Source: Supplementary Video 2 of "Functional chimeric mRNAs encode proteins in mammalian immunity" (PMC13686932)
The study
The authors look for mRNAs that join exons of two different genes in macrophages. One candidate joins Gsdmd (gasdermin D, a pore-forming protein) to Tmem106a. They test what it does in macrophages that are primed with LPS and then given nigericin, which activates the NLRP3 inflammasome.

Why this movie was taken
It shows the mutant half of a pair; a separate movie shows wild-type cells. The cells are bone-marrow-derived macrophages from G-T Stop mice, in which one base change in Tmem106a exon 6 was designed to put an early stop codon in the chimeric reading frame while leaving normal GSDMD and TMEM106A unchanged. After LPS priming, nigericin (5 µM) and propidium iodide were added together and recording began. Grey is bright-field; red is propidium iodide, a dye that enters cells with permeabilised membranes and stains nucleic acid. Single panel, 20x objective, 37 °C. The printed clock runs from 0 to 115 min over 24 frames (about 5 min apart if evenly spaced; the methods give imaging every 2.5 min for 2 h). Scale bar 25 µm.

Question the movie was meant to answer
Do these mutant macrophages take up the dye after nigericin, and if so when, where and in how many cells?

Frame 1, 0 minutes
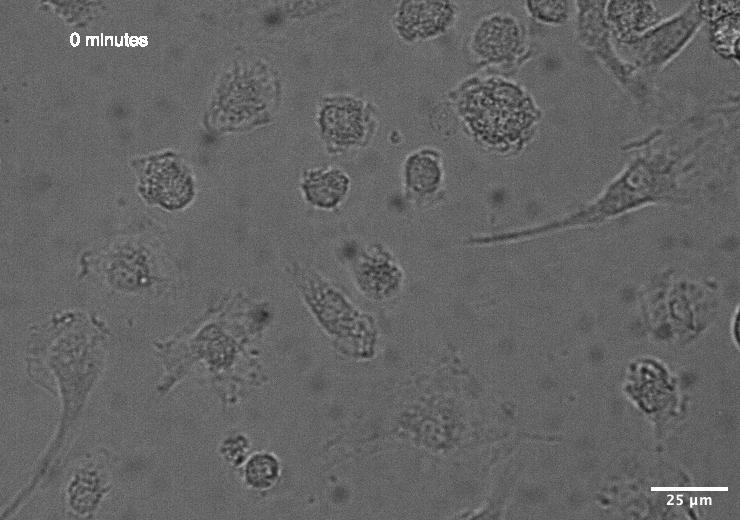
These bone-marrow-derived macrophages have been primed and have just received their second signal, and their plasma membranes still exclude propidium iodide: no cell carries dye signal at time zero. From other work, LPS acting through TLR4 and NF-κB raises NLRP3 and pro-IL-1β. Nigericin then exchanges potassium for protons, and the resulting potassium loss triggers NLRP3 to assemble with ASC and activate caspase-1. Caspase-1 cuts gasdermin D, whose N-terminal fragments form plasma-membrane pores. These release IL-1β and admit propidium, which brightens on nucleic acid; full rupture follows later, aided by NINJ1.

Here normal GSDMD and TMEM106A should remain, while the early stop should truncate the chimeric protein. The dye therefore tests whether permeabilisation still proceeds without the full-length chimera, though only comparison with wild type can assign an effect to it.

The two dozen or so macrophages vary in adhesion and polarity. Some are compact and granular with ruffled margins, others lie thinly spread, and a few are polarised with long trailing processes, one showing a clear nucleus with a probable nucleolus. None shows the swollen, ghost-like body typical of late pyroptosis. A few small, rounded cells may be loosely attached or stressed, but they too exclude the dye.

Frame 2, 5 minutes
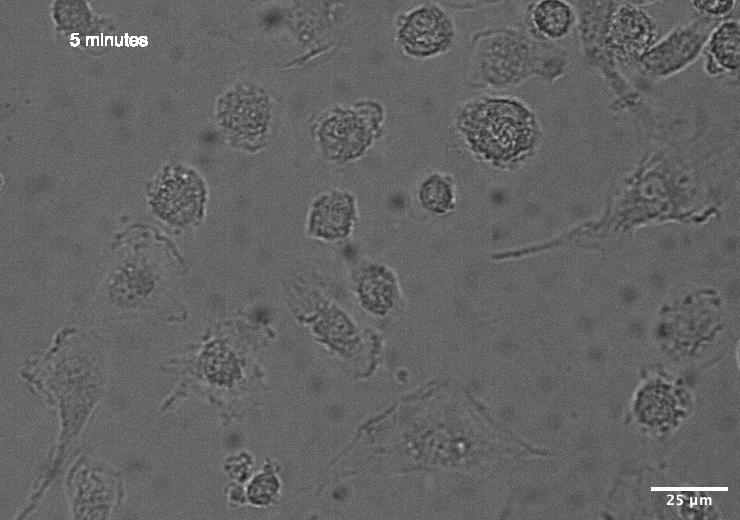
The macrophages are still alive and actively remodelling their actin, and five minutes of nigericin has not opened their membranes to propidium: no cell carries dye signal. Several cells throw out curved ruffles, most clearly the upper-central cell, which now has a broad rounded lobe on one side, and the elongated cell below it, with a new arc at its lower end. The long polarised cell has drawn the tip of its tail in by roughly 8 µm while its opposite margin ruffles. Such coordinated protrusion and retraction needs ATP and an intact cortex, so these cells are not yet lysing.

Other cells have lost their thin skirts and become more compact, including the small central one. This could be ordinary motility, early loss of adhesion or nigericin-driven ion and volume change; one interval cannot separate these. Potassium efflux and NLRP3 assembly may be under way, but neither is reported here. Permeabilisation at five minutes would be early even in wild-type cells, so the mutation's effect remains untested.

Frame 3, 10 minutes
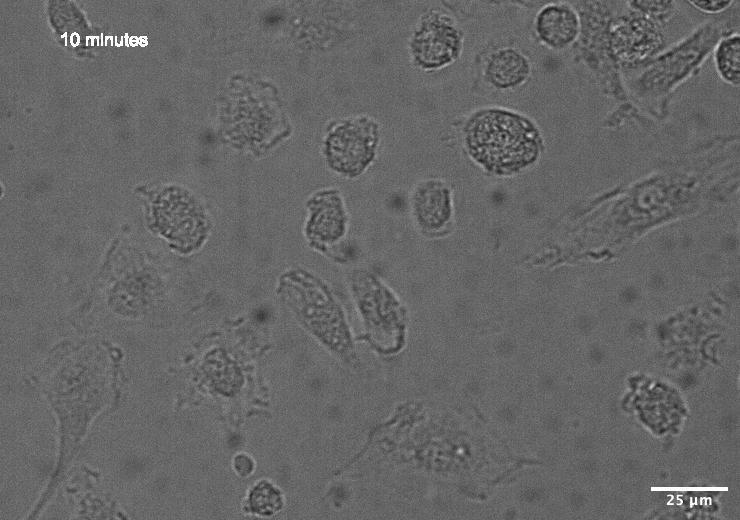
Ten minutes into nigericin, the macrophages are still crawling and reshaping, and every one excludes propidium, so no gasdermin pore or rupture large enough to admit the dye is detectable. The small central cell, compact at five minutes, has lengthened from about 13 to 19 µm and regrown a thin skirt. Its earlier rounding was therefore reversible, which weakens loss of adhesion or progressive injury as the explanation for that cell.

The long polarised cell has replaced its narrow tail with a broad, ruffled margin, probably as Rac- and Arp2/3-driven actin assembly spread into a formerly contractile rear. Two neighbours below centre have become elongated ovals, one with a new curved margin at its lower end, while the upper-central cell has withdrawn its lobe. Near the top, a spread cell has rounded up and the large granular cell has a smoother outline; motility or ion-driven volume change could explain either. Upstream NLRP3 signalling may be building, but the cells do not reveal it here.

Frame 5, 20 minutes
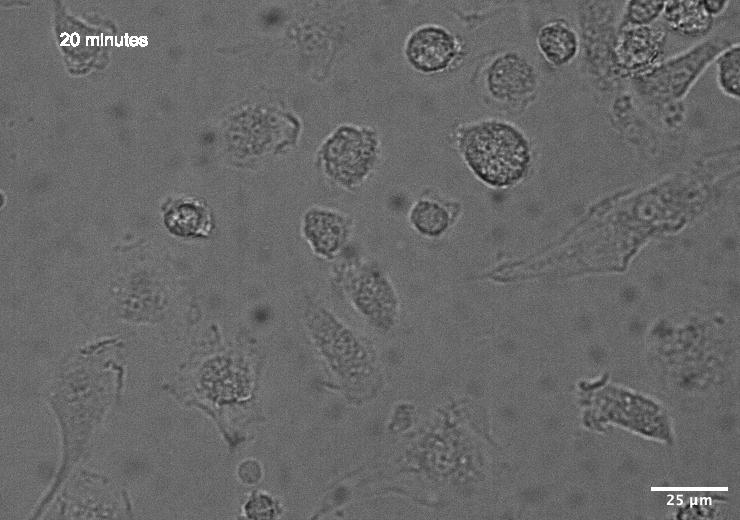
The macrophages still exclude propidium after 20 minutes of nigericin, and most remain motile, so no membrane opening large enough to load them with dye is evident. The compact cell near the right edge has polarised, stretching from about 20 to 30 µm behind a folded leading ruffle, and the large spindle-shaped cell has extended its narrow end by more than 10 µm. The paired oval cells have slid past each other. This needs actin turnover and ATP, so severe energy collapse is unlikely in these cells.

The small central cell has rounded again to about 13 µm and now ruffles on its opposite side, supporting cyclic motility rather than progressive injury. One macrophage on the left stands out: over ten minutes it has contracted steadily from about 22 to 15 µm and become refractile. Cortical contraction with loss of adhesion, or potassium and water loss, could cause this. Without swelling or dye entry, it cannot be called pyroptotic.

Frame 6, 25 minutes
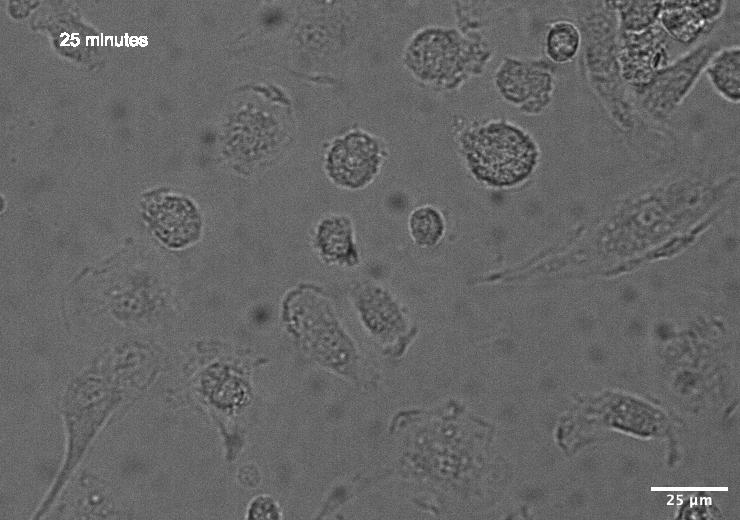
Twenty-five minutes into nigericin, these mutant macrophages still exclude propidium and keep switching between contraction and spreading. The contracted, refractile cell on the left has re-expanded from about 15 to 20 µm and regained a granular, ruffled body, so its shrinkage was reversible; the earlier suggestion of steady volume loss now looks less likely than a passing cortical contraction. A compact cell near the top has likewise spread from roughly 17 to 28 µm behind a ruffled skirt.

The polarised cell at lower right has opened its narrow front into a broad, curved lamella, while the left-hand oval cell has formed a ruffle at the end opposite its previous one, probably by moving Rac-driven actin assembly. The large spindle cell has pulled in its angular side. Two small cells have become smoother and rounder, but without swelling or dye entry. NLRP3 signalling could be active upstream; detectable permeabilisation has not followed.

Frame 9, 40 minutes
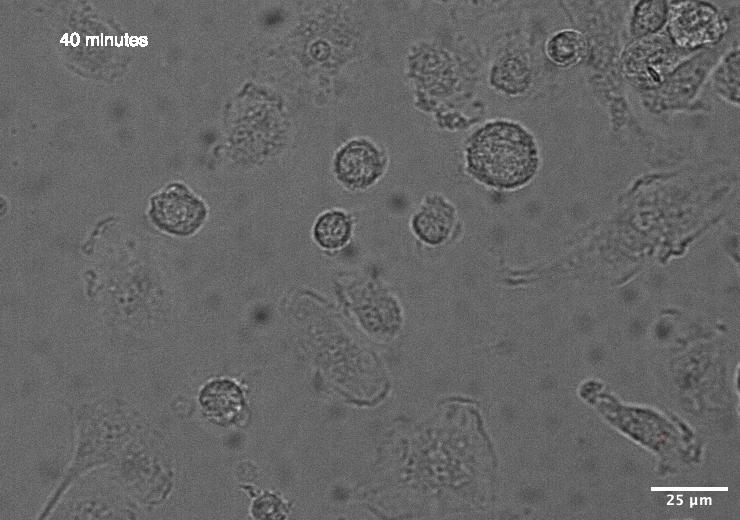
The first sign of failure among these mutant macrophages may be structural. The top spread cell, still extended and full of bright vesicles at 35 minutes, has by 40 lost any sharp margin and exposes a round body about 7 µm across, probably its nucleus. That body excludes propidium, so this could be early collapse or a living cell thinning over its nucleus.

The only dye so far is a trace in the polarised cell at lower right, a faint spot first detectable at 35 minutes and still present at 40. It is only a few micrometres across, smaller than a nucleus, and the cell has meanwhile folded its broad lamella into a narrow body with a knobbed end. Such reshaping argues against rupture. Slow entry through a few pores is possible, but so is dye bound to nucleic acid in engulfed debris; a brightening, nucleus-wide signal would favour permeabilisation.

All other macrophages exclude the dye. The left-hand refractile cell rounded up again and then partly re-spread, supporting cyclic contraction. The left oval cell shortened, then flattened to roughly 50 µm behind a continuous margin; its paleness reflects thinness, not a lysed ghost. The tailed cell at lower left of centre has withdrawn its skirt and tail and stayed round for about ten minutes, from lost adhesion or possibly early injury.

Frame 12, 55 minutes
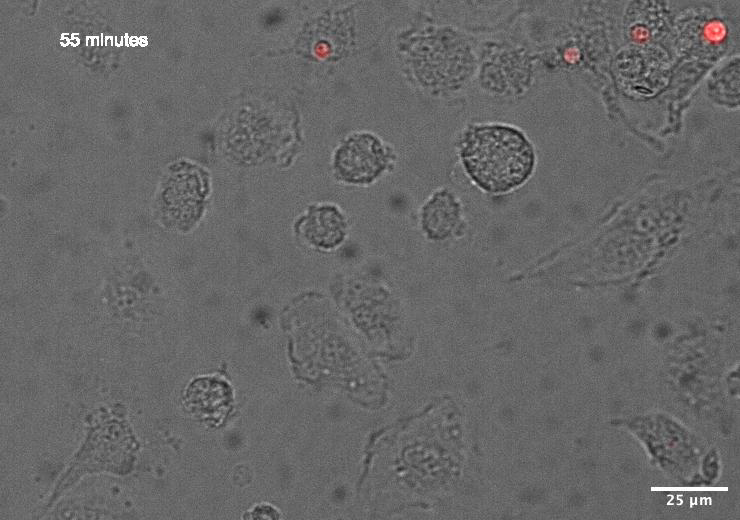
Membrane permeabilisation has probably begun in a minority of these mutant macrophages: four cells along the upper edge now carry clear propidium signal. Two load by 45 minutes. The top spread cell stains in the round body, about 7 µm across, that it had exposed at 40; a clustered cell in the upper right, large and granular at 40, is flatter and faintly positive at 45, then bright by 50. Its neighbour follows by 50. The small round refractile cell shrinks and loses contrast at 50, leaving a dye-positive spot by 55.

These compact signals fit dye binding nuclear DNA, perhaps in shrunken nuclei, after gasdermin pores or rupture. In the top cell, loss of form came a frame before detectable dye. No dye-positive cell obviously balloons, though a dye-free cell in the cluster has become a smooth-rimmed dome about 19 µm across. Another form of death, or dead bodies engulfed by living cells, remains possible.

Most cells still exclude dye and ruffle, including the tailed cell that rounded up, which weakens early injury there. The lower-right cell's speck stays tiny while the cell reshapes, favouring engulfed debris over progressive permeabilisation.

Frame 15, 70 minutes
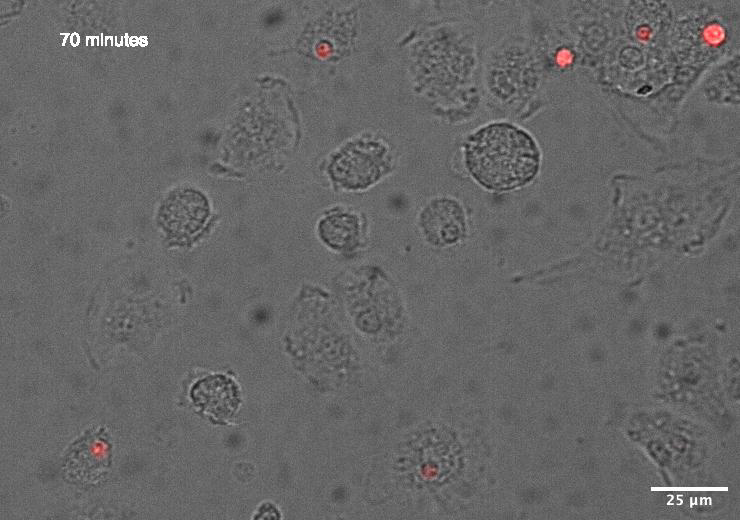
Two more mutant macrophages have permeabilised, both well-spread, ruffling cells beforehand, bringing the dye-positive count to about six; most cells still exclude propidium. The lower-left polarised cell pulls in its long tail, shrinking from about 45 to 20 µm as faint dye appears at 60 minutes, then brightens by 65. The broad cell at bottom centre still has a sharp lamella at 60, loses it by 65, and carries dye by 70, leaving a flat granular body. Cortical actin thus probably fails around or just before dye entry, perhaps through ATP loss or calcium influx via small pores.

In both, the signal is a compact spot 5–7 µm across, consistent with a condensed nucleus. Its timing with collapse makes engulfed debris less likely here, but gasdermin pores cannot be distinguished from another lytic route.

Two further cells may be starting to fail without dye. In the upper-right cluster, the domed cell abruptly flattens by 70, exposing a nucleus-like ring. The small central cell that had repeatedly rounded and re-spread also shows such a ring. Re-spreading could still explain either.

The lower-right cell's speck has faded almost to nothing while that cell keeps reshaping, so it was not progressive permeabilisation. Elsewhere, the pale left cell and large spindle cell extend new lamellae.

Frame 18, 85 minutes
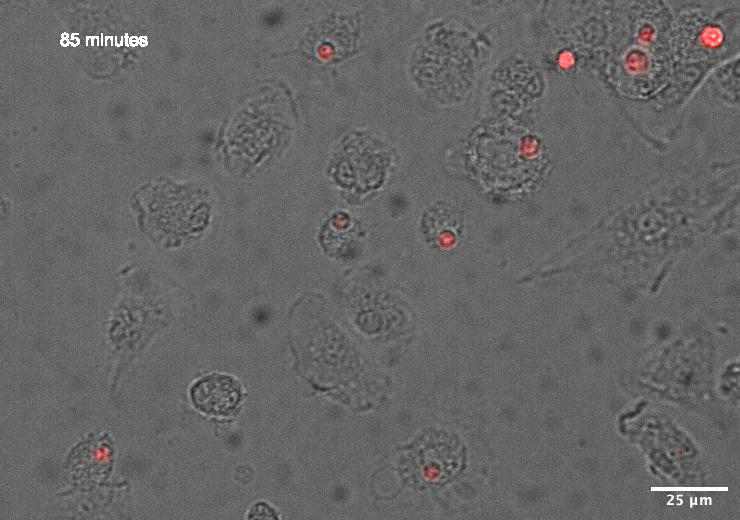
Permeabilisation is now spreading through these mutant macrophages: four more load propidium, bringing the total to about ten, although many still exclude it. The order of events is clearest in the large, taut, round cell. Between 70 and 75 minutes it abruptly becomes flat, granular and low in contrast, exposing a dye-free, nucleus-like body about 7 µm across; dye is faint there at 80 and strong by 85. The small central cell, which exposed its nucleus at 70, is faintly stained at 75 and bright by 80. Its left-hand neighbour exposes a nucleus at 80 and stains at 85. The domed cell in the upper-right cluster also fills with dye from 75, so its flattening was early collapse rather than re-spreading.

Collapse thus precedes detectable dye by about one 5-minute interval; faint dye below the display floor would shorten that lag. In macrophages with other inflammasomes, calcium influx and swelling precede membrane rupture, while nuclear rounding and condensation accompany it (PMC6294780). Small pores could likewise weaken these cells before enough propidium enters, with NINJ1-driven rupture possibly following. Gasdermin dependence remains untested.

Survivors still remodel: the left-hand refractile cell spreads, while the pale cell narrows into a tailed form.

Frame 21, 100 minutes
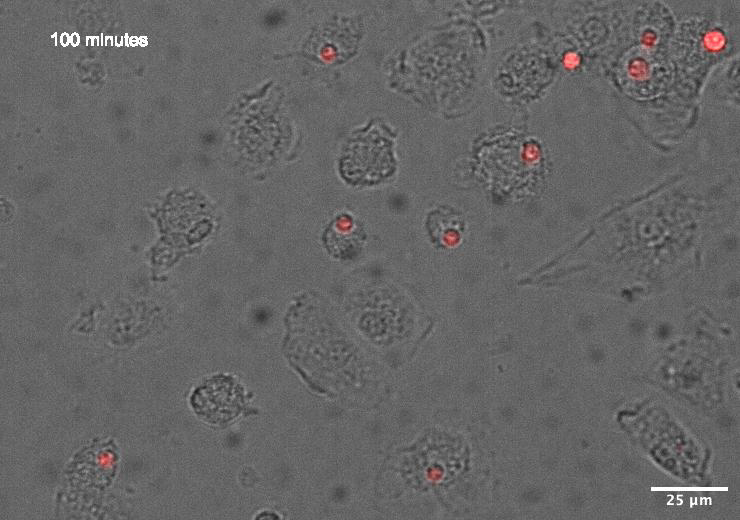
No further macrophage has permeabilised in these 15 minutes: the same ten or so carry propidium, after four loaded in the previous 15. With so few cells, this lull could be chance. Survivors may have failed to assemble inflammasomes, or repaired early pores, as ESCRT-III does in other studies; neither is visible here.

The dye-positive cells keep compact nuclear signals, mostly in flat, granular bodies, and no longer crawl, as expected of lasting membrane failure. The dye-free cells still regulate actin. The large spindle cell forms a ruffle along its lower margin by 90 minutes, which folds down to a small remnant by 100, around a dye-free nucleus. The pale left cell fans out by 95 and retracts by 100, while the macrophage above the central pair of dead cells rounds up and then ruffles again. Rounding alone therefore still does not predict death.

The lower-right cell's speck is detectable at 85 minutes, absent at 90 and 95, and back at 100 while the cell keeps reshaping. This fits a particle moving through focus better than progressive permeabilisation.

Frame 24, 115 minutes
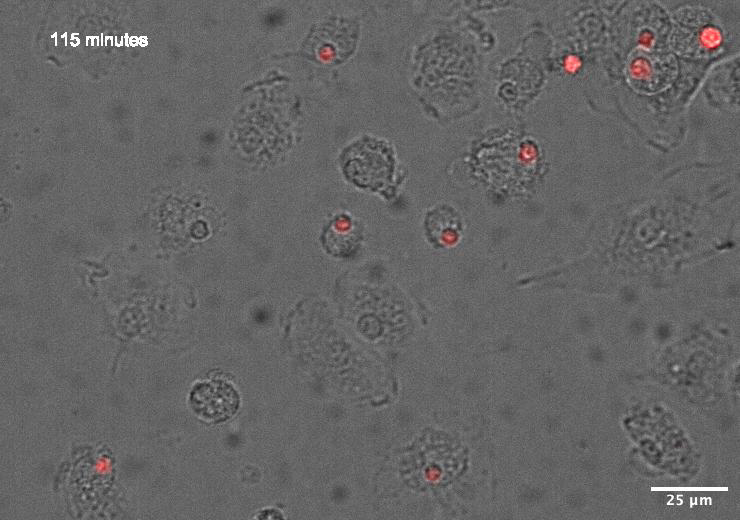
Permeabilisation has not spread further as the movie ends, with the same ten or so macrophages dye-positive, but two dye-free cells may be entering the collapse that preceded dye loading elsewhere. The left-hand refractile cell stays granular and ruffled to 110 minutes, with an oval body near one margin; by 115 the cell is flat, pale and without ruffles, and that body is a dark, round, nucleus-like ring about 6 µm across. This is the stronger case. The cell beside the small bright remnant near the top also shows a sharp ring at 115, but it showed a fainter one at 100 and ruffled again afterwards. If they follow the earlier cells, dye would arrive about 5 minutes later, just beyond the recording, so the lull may partly reflect the lag in dye entry.

A visible nucleus alone is not decisive: the right-hand oval cell shows one but keeps a ruffled margin, as does the pale left cell while it fans out. Two dye-positive cells at upper right have smooth, rounded outlines, possibly ballooned membrane.

Thus these mutant macrophages do permeabilise, late and asynchronously, in under half the cells; whether the mutation delays or reduces this needs comparison with wild type.

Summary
Nigericin drives potassium out of LPS-primed macrophages. In other work this activates NLRP3 and caspase-1, and cleaved gasdermin D then opens pores that can admit propidium. The movie reports only the late steps: cell collapse and dye entry.

For the first 30 minutes these mutant macrophages exclude dye while ruffling, polarising, rounding and re-spreading, so their actin and energy supply still work. A tiny speck appears in one motile cell at about 35 minutes, fades and returns, and is probably engulfed debris. The top spread cell loses form and exposes its nucleus at 40. Clear loading begins by 45 minutes in that cell and one in the upper-right cluster, reaches four cells by 55, about six by 70 and about ten by 85. In the best-resolved cells, the body flattens and exposes a compact nucleus before dye is detectable, and the dye then stays confined there. No new cell loads from 85 to 115 minutes, although one dye-free cell looks collapsed at the end and another may be. Other survivors continue to reshape.

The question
Yes, some mutant macrophages take up propidium. The 0, 20 and 40 minute frames show no convincing permeabilisation. Loading starts by 45 minutes, and the 85 and 115 minute frames show about ten positive cells out of roughly two to three dozen, under half. Dye sits in compact, probably nuclear bodies about 4.5–7 µm across; positive cells lie in the upper-right cluster, along the top, near the centre, at bottom centre and at lower left.

The movie answers when, where and how many clearly for this field, within 5-minute sampling, with cells crossing its edges and a display floor that hides faint dye. It only partly addresses the mutation. In the paired wild-type movie an edge clump is positive by 5 minutes, isolated attached cells load from 30, and most of the field's positives, close to twenty, are present by 55, when this field has four. That fits delayed and reduced permeabilisation in the mutant, but with one field each and possibly different display settings it cannot prove it. Gasdermin dependence is untested.

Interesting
1. Collapse precedes detectable dye by about one 5-minute interval, clearest in the large round cell (collapsed at 75, faint at 80, strong at 85). Wild-type cells also expose dye-free nuclei at 45 minutes that stain by 50, so the order is not peculiar to the mutant. Small pores may dissipate ion gradients before propidium accumulates, or cortical failure may come first. The order is fairly sure in several cells, the cause uncertain. Faster imaging with calcium and actin reporters, a smaller dye, and Gsdmd- or Ninj1-deficient cells would test this.

2. Rounding does not predict death: the small central cell and left-hand refractile cell repeatedly rounded and re-spread, remaining dye-free for over an hour, though the central cell stained at 75 minutes. I am confident of the reversibility. Whether survivors lack inflammasomes or repair pores is a guess; ASC-speck and ESCRT-III reporters could tell.

3. Early dye-positive cells lie along the upper edge, several of them adjacent, and two neighbours load by 50 minutes. Dying cells might sensitise contacts, or neighbours might share density or priming. Confidence is low with so few cells. Spatial statistics across many fields, sparse plating and medium flow could test it.

